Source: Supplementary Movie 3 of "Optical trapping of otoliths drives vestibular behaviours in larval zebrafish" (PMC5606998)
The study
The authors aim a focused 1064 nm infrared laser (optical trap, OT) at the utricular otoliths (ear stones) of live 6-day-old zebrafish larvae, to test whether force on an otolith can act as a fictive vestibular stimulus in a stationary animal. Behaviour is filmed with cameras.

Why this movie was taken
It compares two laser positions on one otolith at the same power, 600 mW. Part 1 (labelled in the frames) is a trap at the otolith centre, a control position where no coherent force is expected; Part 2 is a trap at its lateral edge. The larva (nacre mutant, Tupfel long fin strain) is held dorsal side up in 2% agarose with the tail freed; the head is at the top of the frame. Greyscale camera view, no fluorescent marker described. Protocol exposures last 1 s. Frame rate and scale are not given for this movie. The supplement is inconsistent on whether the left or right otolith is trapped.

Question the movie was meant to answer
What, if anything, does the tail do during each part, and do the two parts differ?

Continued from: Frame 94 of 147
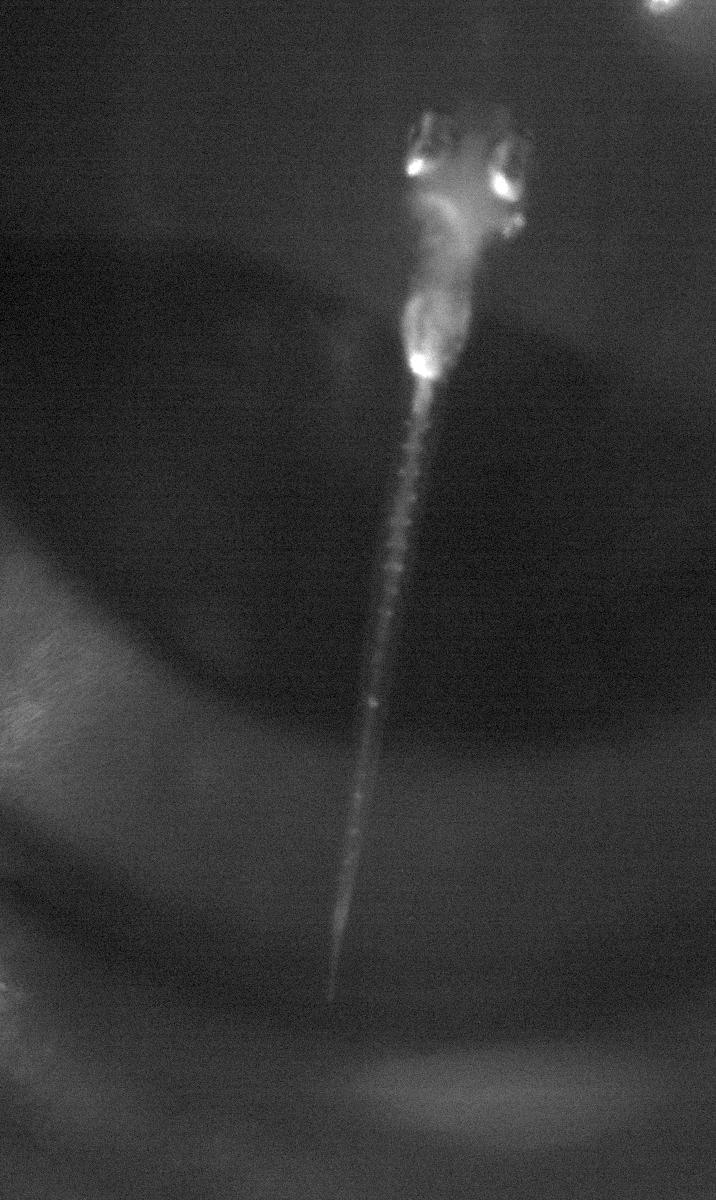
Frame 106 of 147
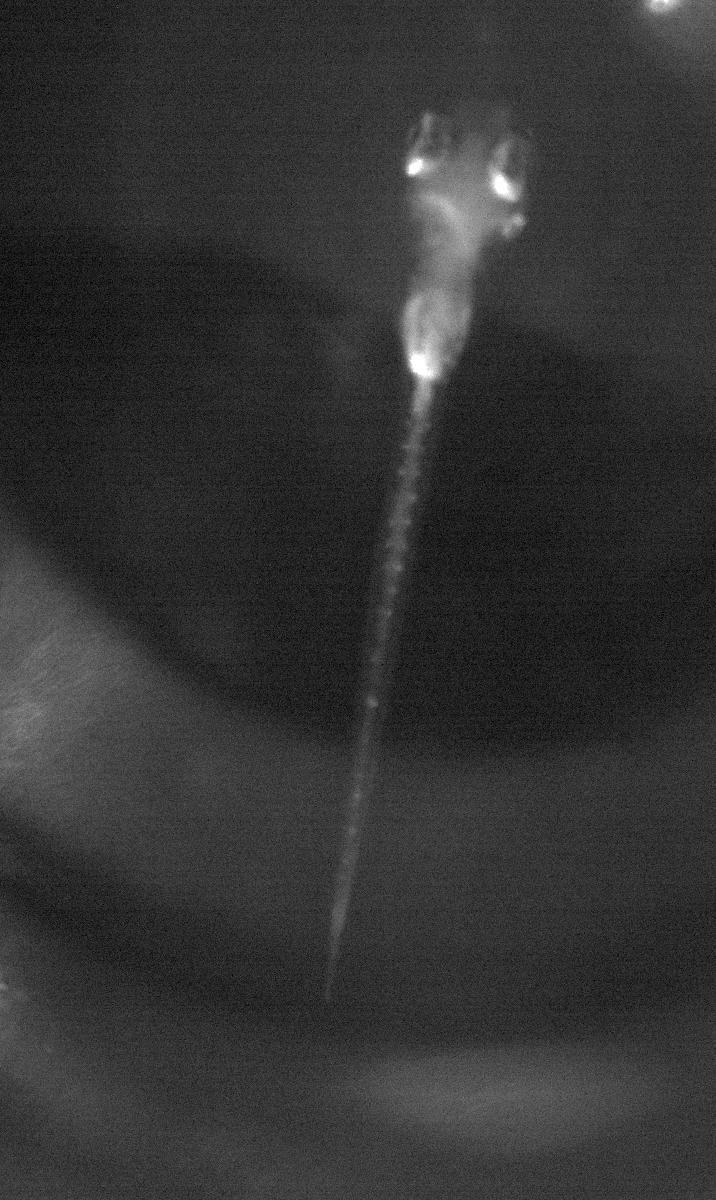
The larva's motor system is still at rest, and with no exposure marker at any moment sampled, this is best read as continuing pre-laser baseline for the edge trap. The myotomes and the bright spot along the tail hold their line, no bend starts near the trunk, and the eyes do not visibly turn, so left and right axial muscle tone remains balanced.

The slight tip shift noted earlier has not grown. If anything, the tip has eased back by a hair, which fits passive drift of the freed tail or tiny fluctuations in tone better than the start of a contraction.

If the timing inferred from Part 1 holds, this adds roughly 0.6 s of quiet. The larva is therefore not swimming often on its own here, so a clear tail movement beginning with the edge exposure would be unlikely to be a coincidence, although one trial cannot exclude it.

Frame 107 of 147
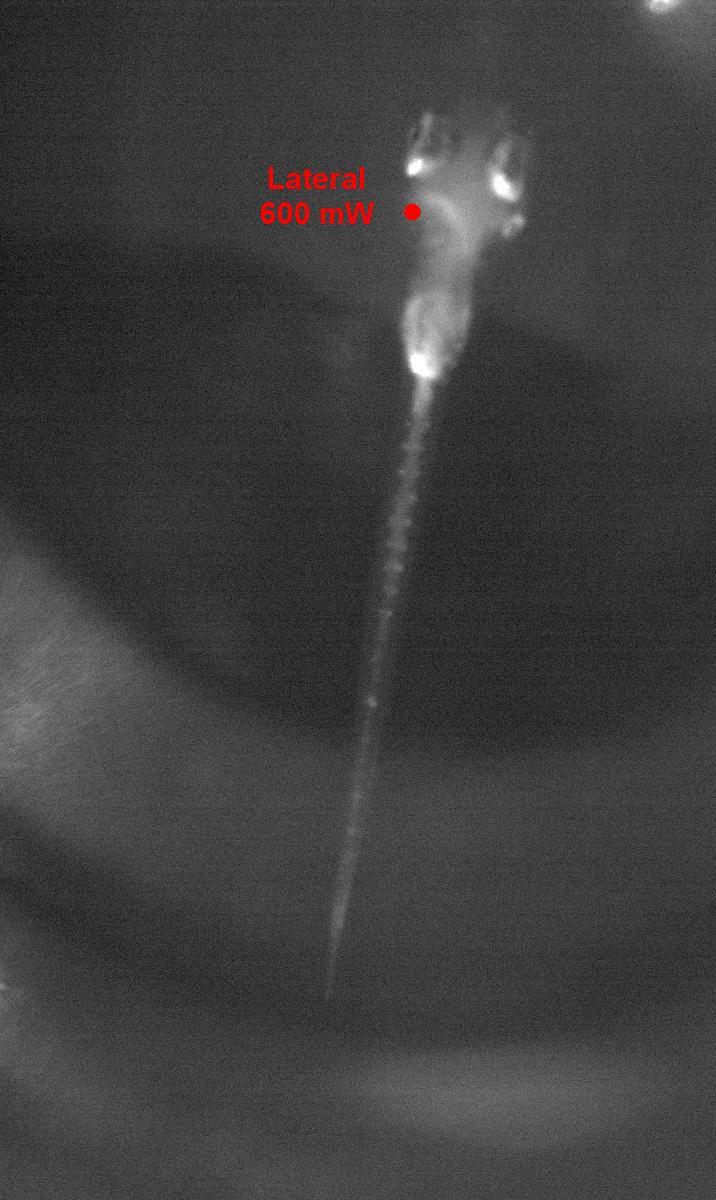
The ear now comes under the edge trap: the lateral-exposure marker first appears here, beside the head behind the same eye as in Part 1, and the field brightens as it did in the control. The stone should now feel a net sideways force. Because it is probably optically denser than its surroundings, it should be drawn toward the beam, outward. An outward shift would resemble a tilt with that ear down, but neither the stone nor its hair bundles can be seen.

The motor system has not answered yet. The myotomes near the trunk, the bright spot and the tail tip hold their places, and the eyes show no clear turn. At roughly 50 ms per frame or less, hair cells may already be signalling while the relay to axial muscle is incomplete or the contraction is too small to see, so this is not evidence of no response. It does give a quiet posture right at onset, against which the next frames can be judged.

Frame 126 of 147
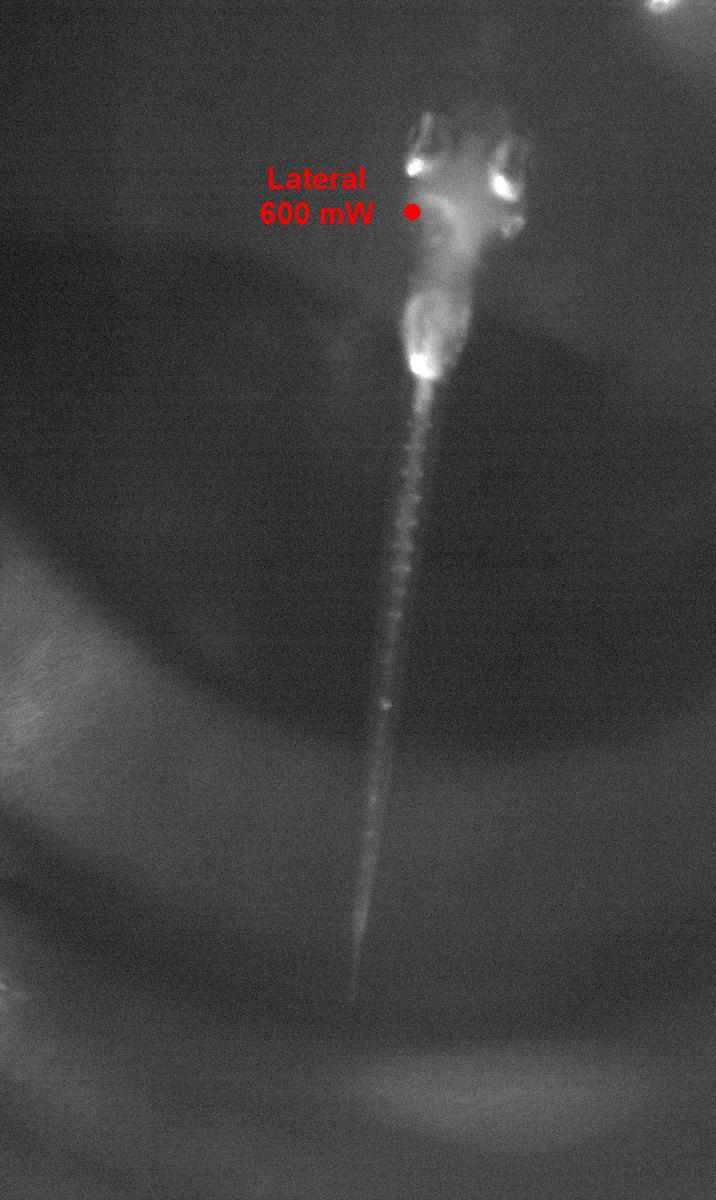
The larva's motor system now responds: during the edge exposure the tail swings away from the trapped ear and stays there. The bend begins one frame after the marker appears, about 50 to 100 ms from laser onset. It starts just behind the swim bladder while the tip still lags, so muscle there leads and the rest of the tail is carried after it. The front half of the tail is nearly at its final angle within about 0.5 s. The rear half keeps creeping, and the tail ends a little over two degrees from rest, well beyond the baseline wander.

This is a held postural bend, not a swim bout, since no alternating wave appears. It resembles the reflex of head-fixed larvae tilted to one side, which bend toward the raised ear through the tangential nucleus, midbrain reticulospinal neurons and slow posterior hypaxial muscles beside the swim bladder (PMC10006170). A stone drawn outward should mimic that ear going down, so the direction fits. The centred trap at equal power left the tail still, so force explains this better than light or general heating, though local heating at the edge remains possible. Any eye turn is too small to separate from slight head movement.

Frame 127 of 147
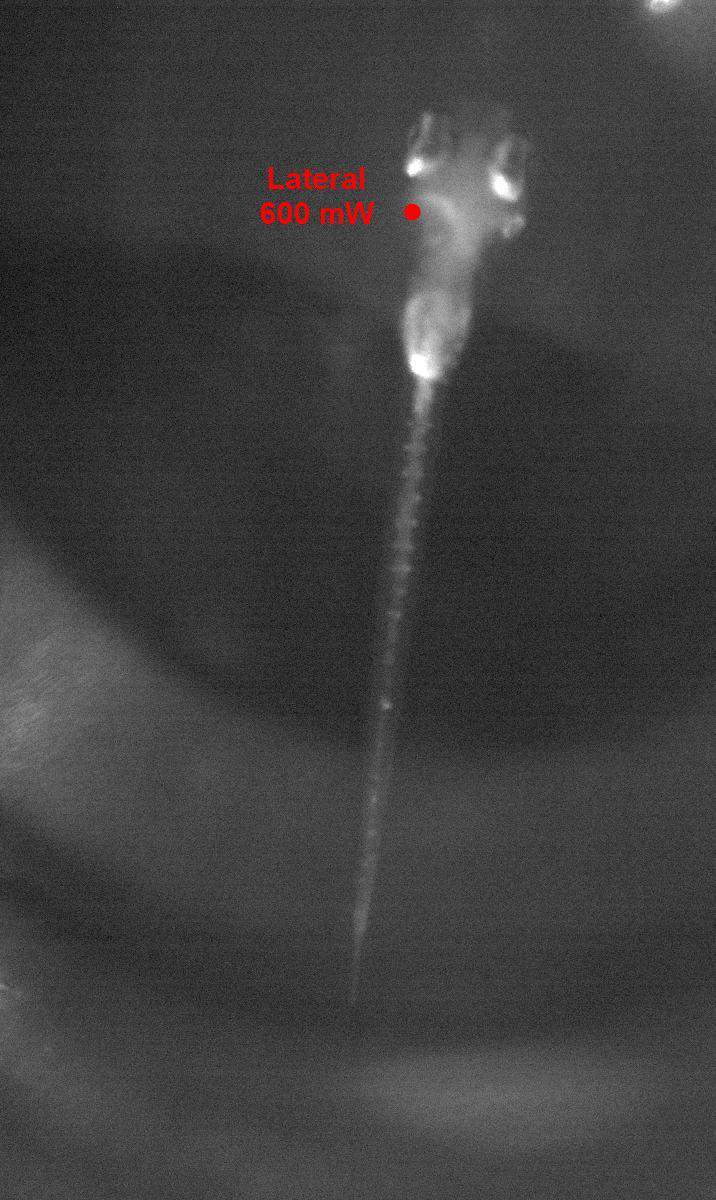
The larva holds the bend. The tail stays in its deflected position from just behind the swim bladder to the tip, and the bright spot along it has not moved, so any remaining creep is too small to see in one frame. The eyes still show no clear turn.

With the marker still on, the axial muscles are probably being held at unequal tone by continuing vestibular drive. A hold like this fits an otolith kept displaced, as in a sustained tilt, with the hair cells and afferents not adapting enough to let the tail return. The stone's position and the afferent firing are not visible, so this remains an inference.

The marker has now spanned about as many frames as in Part 1, so the exposure is probably near its end. If the force maintains the posture, the tail should relax toward its starting line once the trap goes off.

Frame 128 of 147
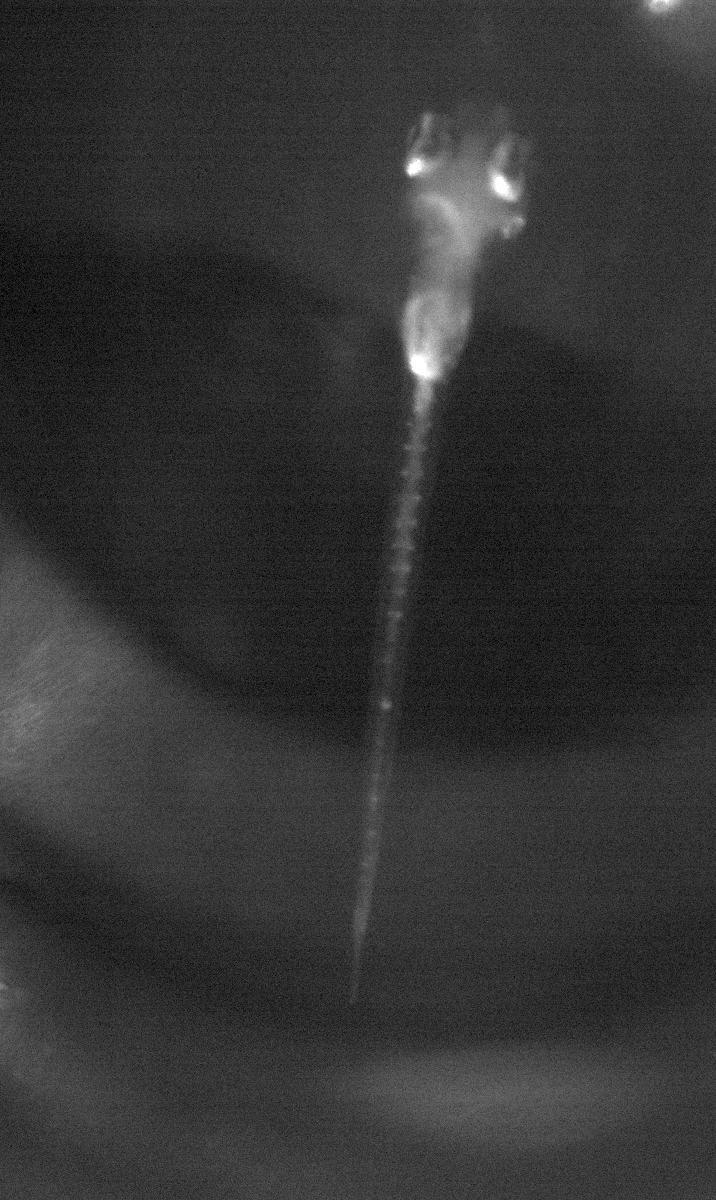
The edge exposure now appears to be over, since its marker is gone, but the larva still holds the bend. The myotomes behind the swim bladder, the bright spot along the tail and the tip all keep their deflected positions, and the eyes show no clear turn.

This does not yet count against force maintaining the posture. At about 50 ms per frame, or less if the trap closed just before this frame, the stone may already have sprung back while the change is still passing through afferents, hindbrain and spinal motor neurons. The axial muscle must then relax, and the tail's own stiffness must swing it back against the water.

A return over the next few frames would tie the bend to the exposure. A longer hold would suggest motor activity outlasting the stimulus. Because locally heated tissue also cools after switch-off, the return alone could not exclude a thermal contribution.

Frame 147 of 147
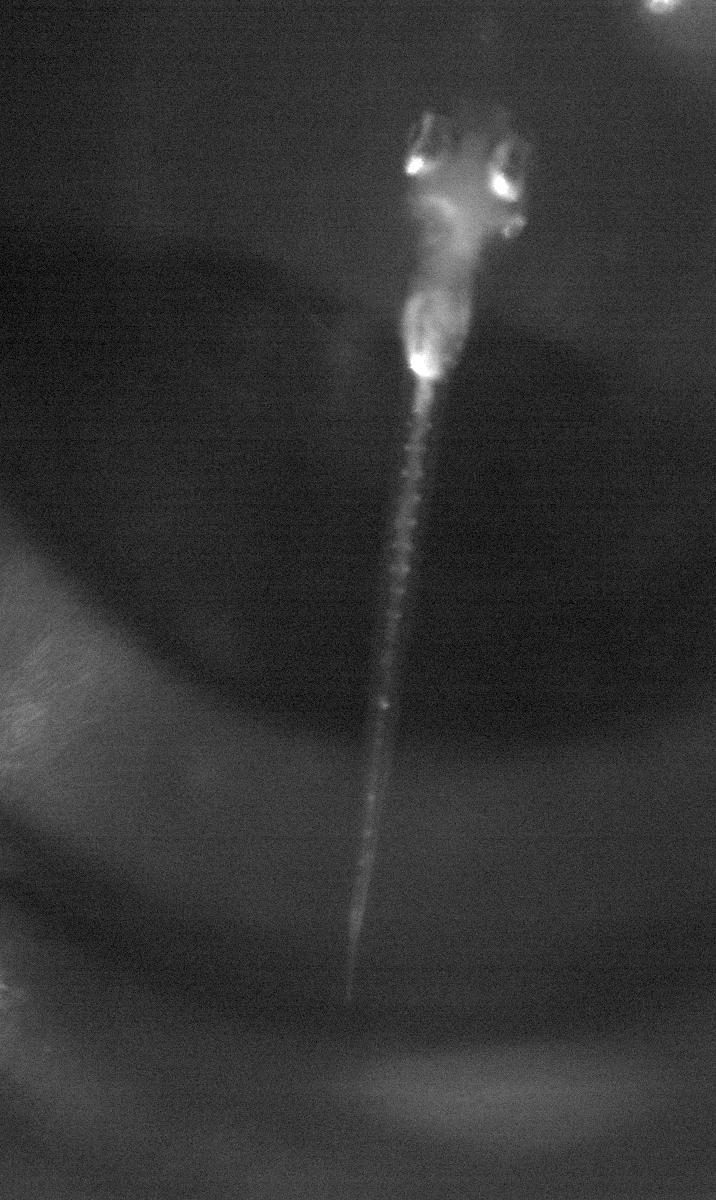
The larva's tail starts to relax after the edge exposure, though the return is slow and interrupted. The bend holds for about two frames, then eases slightly. About 0.3 s after the laser goes off, a brief flick breaks in: the tail base eases back, the body jerks very slightly forward, and the tail swings further the same way, the tip passing its earlier extreme before falling back. It then straightens smoothly to about two thirds of its held deflection. In the last frame the small forward jerk recurs and the tail swings out again, and the movie ends there.

The relaxation ties the held bend to the exposure. At about 50 ms per frame, this interval is roughly 1 s, so the return is much slower than the onset. Slowly fading hindbrain or spinal drive, slow muscle relaxing, or a stone creeping back could each set that pace.

The flicks probably come from a separate, brief motor command, perhaps an aborted swim, added to the postural tone. Neither coincides with laser-off, so they may be spontaneous or a delayed reaction.

The two parts differ: centre trapping left the tail still, while edge trapping gave a prompt bend away from the trapped ear that outlasted the light and partly relaxed. One trial each supports a force-driven vestibular response without proving it.

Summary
A utricular otolith rests on hair cells. When force shears their bundles, afferents signal to the hindbrain, whose descending neurons adjust axial muscle tone (known from other work). Here light replaces inertia in a still larva. Neither stone, hair cells nor neurons are resolved, so the tail is the readout. Times assume that each marker spans the 1 s pulse, giving about 50 ms per frame. The field brightens with each marker, so the laser was on in both parts.

In Part 1 the larva rested with a straight tail (live frames 21–33; frames 1–20 are a title still). It stayed still through the centred exposure (frames 34–53) and, apart from a creep of about 0.1 degree, for about 1 s afterwards (to frame 73).

Part 2, a separate recording, began in nearly the same posture (frames 74–93 are a still, 94–106 live baseline). One frame after the edge exposure began (frame 107), the tail started to bend away from the trapped ear, first just behind the swim bladder and then toward the tip. It reached a little over two degrees by frame 127. After the marker disappeared the bend held briefly, was broken by a flick (frames 133–136), then relaxed to about two thirds (frame 146). A second flick was starting in frame 147.

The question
The movie answers the behavioural question clearly for this larva: the two parts differ. During centre trapping the tail does not visibly move (compare frames 33, 35 and 53). During edge trapping it makes a small, one-sided bend away from the trapped ear (compare frames 107, 108 and 126). The bend exceeds the pre-laser wander.

The movie only partly answers why. Equal power argues against light or general heating and fits lateral force on the otolith, but edge heating differs, stone motion is unseen, and each position has one trial here. The direction matches the reflex bend toward the raised ear in tilted larvae (PMC10006170). Which ear was trapped is unresolved, because another of the study's movies shows this larva mirror-reversed. "Away from the trapped ear" holds either way.

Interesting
The bend outlasts the exposure and relaxes far more slowly than it began (frames 128–146). Hindbrain or spinal drive may fade slowly, slow muscle may relax slowly, or the otolith may creep back. The slow decay is clear, its cause uncertain. Another movie of this larva also shows an edge-trap bend decaying after the laser. Longer filming with motor nerve recording and otolith tracking would separate the causes.

The bend starts beside the swim bladder, and the rear tail keeps creeping after the front half is nearly settled (frames 108–127). Slow posterior hypaxial muscle there is a good candidate, with water drag delaying the tip, but the agarose edge could set the hinge. I am fairly sure of the sequence, unsure of the muscle. High-speed filming with calcium imaging of that muscle would test this.

Two brief flicks with a slight forward jerk appear only after the edge exposure (frames 134 and 147). They may be aborted swims evoked by the stimulus, or chance. I am sure they occur, unsure why. Repeated trials with longer baselines would show whether they follow the exposure. No clear eye turn appears, but eye torsion would be hard to see from above.

